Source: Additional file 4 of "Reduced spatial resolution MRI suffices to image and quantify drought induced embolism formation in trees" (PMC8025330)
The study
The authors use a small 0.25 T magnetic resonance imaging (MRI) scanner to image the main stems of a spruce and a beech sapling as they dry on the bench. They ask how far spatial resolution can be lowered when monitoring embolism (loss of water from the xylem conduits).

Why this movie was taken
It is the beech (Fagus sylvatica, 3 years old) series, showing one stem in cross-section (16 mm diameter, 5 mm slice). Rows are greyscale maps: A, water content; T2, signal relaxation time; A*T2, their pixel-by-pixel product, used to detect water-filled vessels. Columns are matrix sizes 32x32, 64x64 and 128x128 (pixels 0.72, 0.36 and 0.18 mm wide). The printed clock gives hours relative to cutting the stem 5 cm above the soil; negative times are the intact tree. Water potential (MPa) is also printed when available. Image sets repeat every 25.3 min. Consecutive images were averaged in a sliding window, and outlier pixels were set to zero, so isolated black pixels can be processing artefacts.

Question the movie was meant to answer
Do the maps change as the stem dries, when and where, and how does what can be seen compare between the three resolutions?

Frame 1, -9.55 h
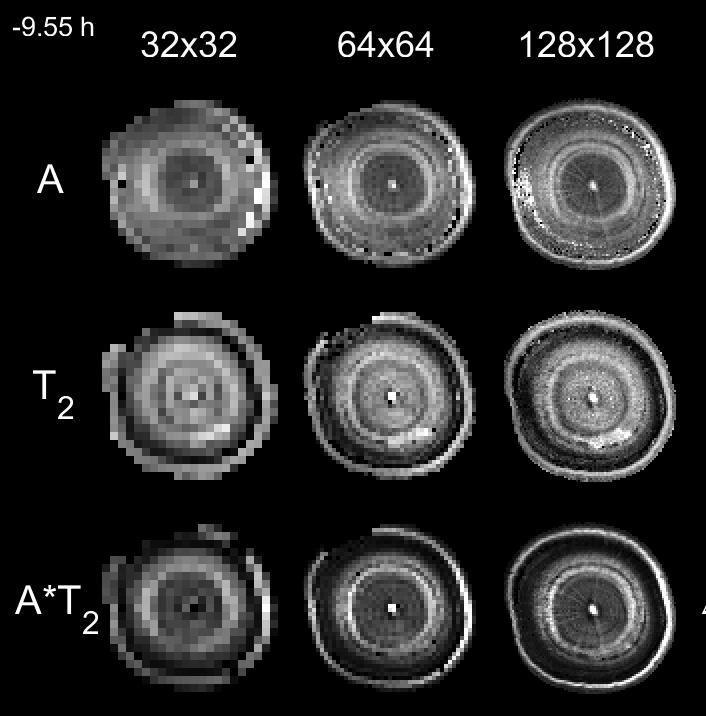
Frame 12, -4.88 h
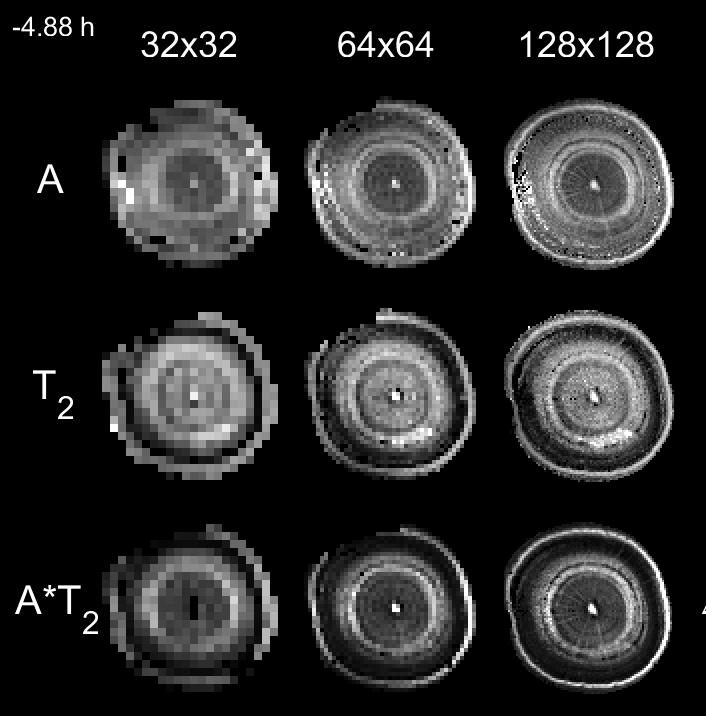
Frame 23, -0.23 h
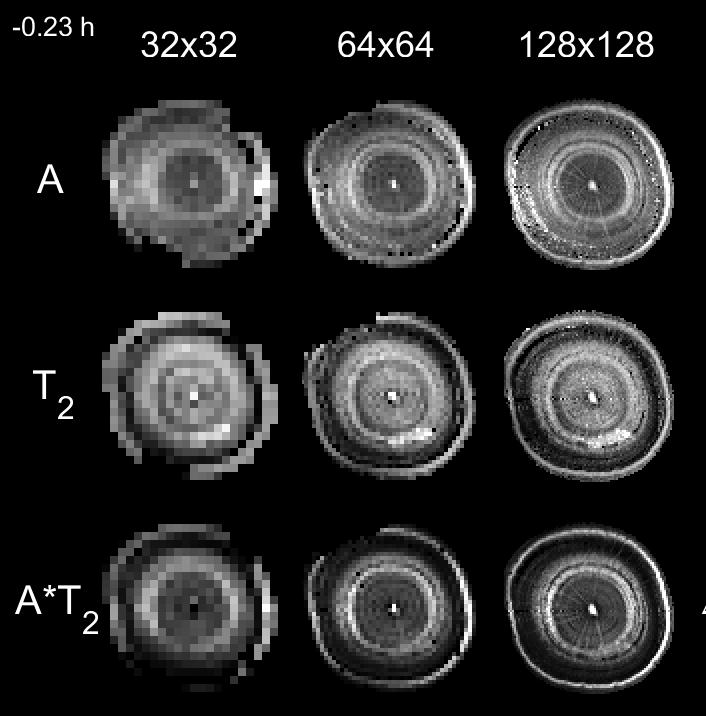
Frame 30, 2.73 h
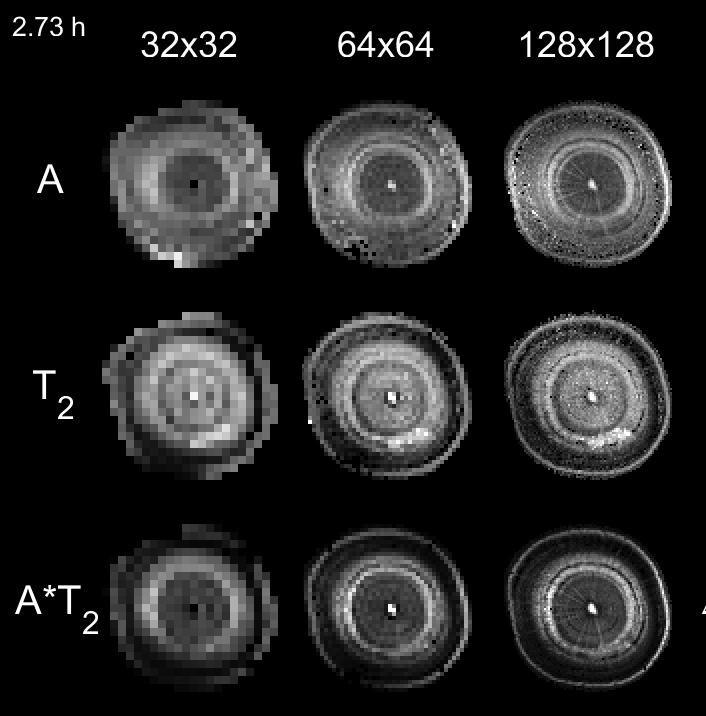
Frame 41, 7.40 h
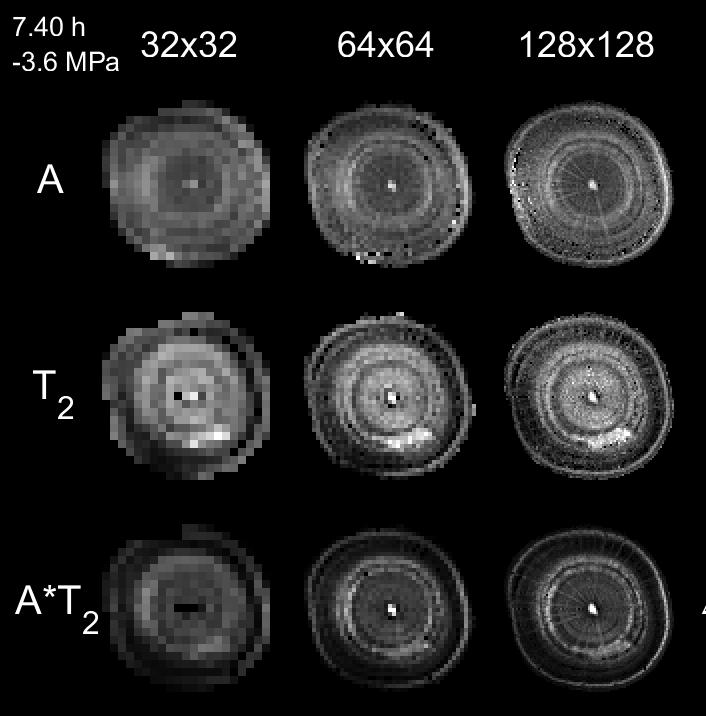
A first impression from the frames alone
A one-sided arc of wood with long T2 stays wet through drying to -5.3 MPa while the bands beside it drain. Frames: the arc is present in the intact stem. It dims only slightly after cutting, then stands out as a crescent in T2, A*T2 and finally A, up to 26.87 h. All resolutions show it in the same place, so it is not fitting flicker. Established: wide conduits holding free water should relax slowly and are expected to be vulnerable, so long T2 combined with resistance to emptying is unexpected. Inference: it could be tension wood with gelatinous fibres, wound or parenchyma-rich tissue, or vessels cut off from the embolizing network. A stable wet sector would bias any whole-section estimate of embolism.

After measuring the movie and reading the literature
One patch of drying beech wood stays wet
In one cut beech sapling, a single curved patch of wood kept most of its water and its slow-relaxing MRI signal while the rest of that ring emptied, and the paper's own stained section shows a red, dark-pored patch in the same place, which suggests plugged vessels.

A cut beech sapling empties the vessels of its second growth ring within about half a day. One crescent on the lower flank does not follow. Eight adjacent ten-degree sectors of 36 keep 69-93% of their A*T2, while the other 28 keep 23-38%. Water content falls 14% in the crescent against 53% elsewhere, and T2 is unchanged against a 36% fall. Drawing the region from the intact tree alone gives the same answer, and all three separately acquired resolution series agree. The crescent is there from the first frame, so drying did not create it. Before cutting it held less water than the rest of its band; it ends as the wettest part because its neighbours drain.

What it is made of is inferred, and the deciding tests (dye perfusion, micro-CT, fine sections, another stem) cannot be run here. The paper's own section is the best guide. Fig. 4b comes from the imaged position. Five of five large rays that I could pair line up with the MRI without rotation, and two others pair only loosely with inner-band peaks. At the crescent's radius, overlapping most of its angle and with a similar lobed outline, is a red-stained patch whose pores look dark instead of open. Gelatinous tension wood should stain blue, and the main blue zones are elsewhere. I favour old discoloured or injured wood with plugged vessels: sealed-off water is outside the stretched sap columns and need not cavitate. Living wound parenchyma, or open but isolated vessels, remain possible.

Three results cut against a simple story. The stain ends about 18 degrees short of the crescent on one side. The crescent's other tail stays wet although its T2 was never long. A second, smaller long-T2 patch drained normally, so long T2 does not in general mark wood that will stay wet; pixelwise there is no positive link either (r = -0.21).

The paper shows the crescent in Figs 2b and 3b and Additional file 2, not evidently in Additional file 1, and never mentions it; it says beech dried uniformly. Its embolism curves should be little affected, because they are normalised to the final pixel count, though I did not recompute them.

That wounded wood plugs its vessels is established (PMC5101214), and MR microscopy of a wounded beech branch exists as a citation I could not open. What seems left as new is modest: one patch, in one stem, followed through the embolism of everything around it, with a matching section. The spruce movie shows nothing like it in six sampled frames, but spruce is no replicate.

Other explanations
Tension wood (0.07): G-layers should stain blue with astra blue (established knowledge); the strongest blue zones lie elsewhere and are not long-T2, and the patch is red; but small blue spots touch its edge. Living parenchyma-rich wound tissue as the water store, without plugging (0.12): would explain retention at -5.3 MPa and the short-T2 tail; the section is too coarse to exclude it. Open vessels merely isolated from the embolising network or unusually resistant (0.12): explains retention and the sharp edge, not the stain, dark pores or long T2 before cutting. Imaging artefact (0.02): three acquisitions agree, a non-circular mask agrees, and the reference tube lies outside the stem on the right, away from the arc. Rotating the stem in the scanner, the first reader's refutation, cannot be done; the matching section stands in for it.

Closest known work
Nearest opened: PMC8025330 (source): same images, arc unremarked. PMC5101214 (passages): CODIT review; wounded wood plugs vessels with tyloses or gels and deposits polyphenols, including a beech reaction zone; no MRI or dry-down in the passages read. PMC8307733 (passages): MRI relaxometry of a drying beech branch; no wet wound sector in the passages found; it cites Oven et al. 2008, '3D magnetic resonance microscopy of a wounded beech branch', which I could not open and which may already describe this contrast. PMC6492020 and PMC3716634, passages only: micro-CT embolism, nothing on plugged wet patches found. PMC13193432 (opening only): tylose-occluded vessels counted as lost conductivity. PMC12177288 (opening only): fibres as water store. Left as new: one patch followed by T2 and A through embolism of its surroundings, with a matching section. One search was refused at the limit.

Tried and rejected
First A and A*T2 traces used a wrong pith centre and displaced regions; redone in a check. The T2 mask itself was unaffected. Pixelwise, intact T2 does not predict retained A*T2 (r = -0.21; intact A r = -0.43). A second long-T2 patch drained and the arc's tail stayed wet without long T2: both against T2 as a general marker. Tension wood tested against the stain and judged unlikely. Histology was matched by hand-read coordinates because the figures were not reachable from Python. Vulnerability curves not recomputed.

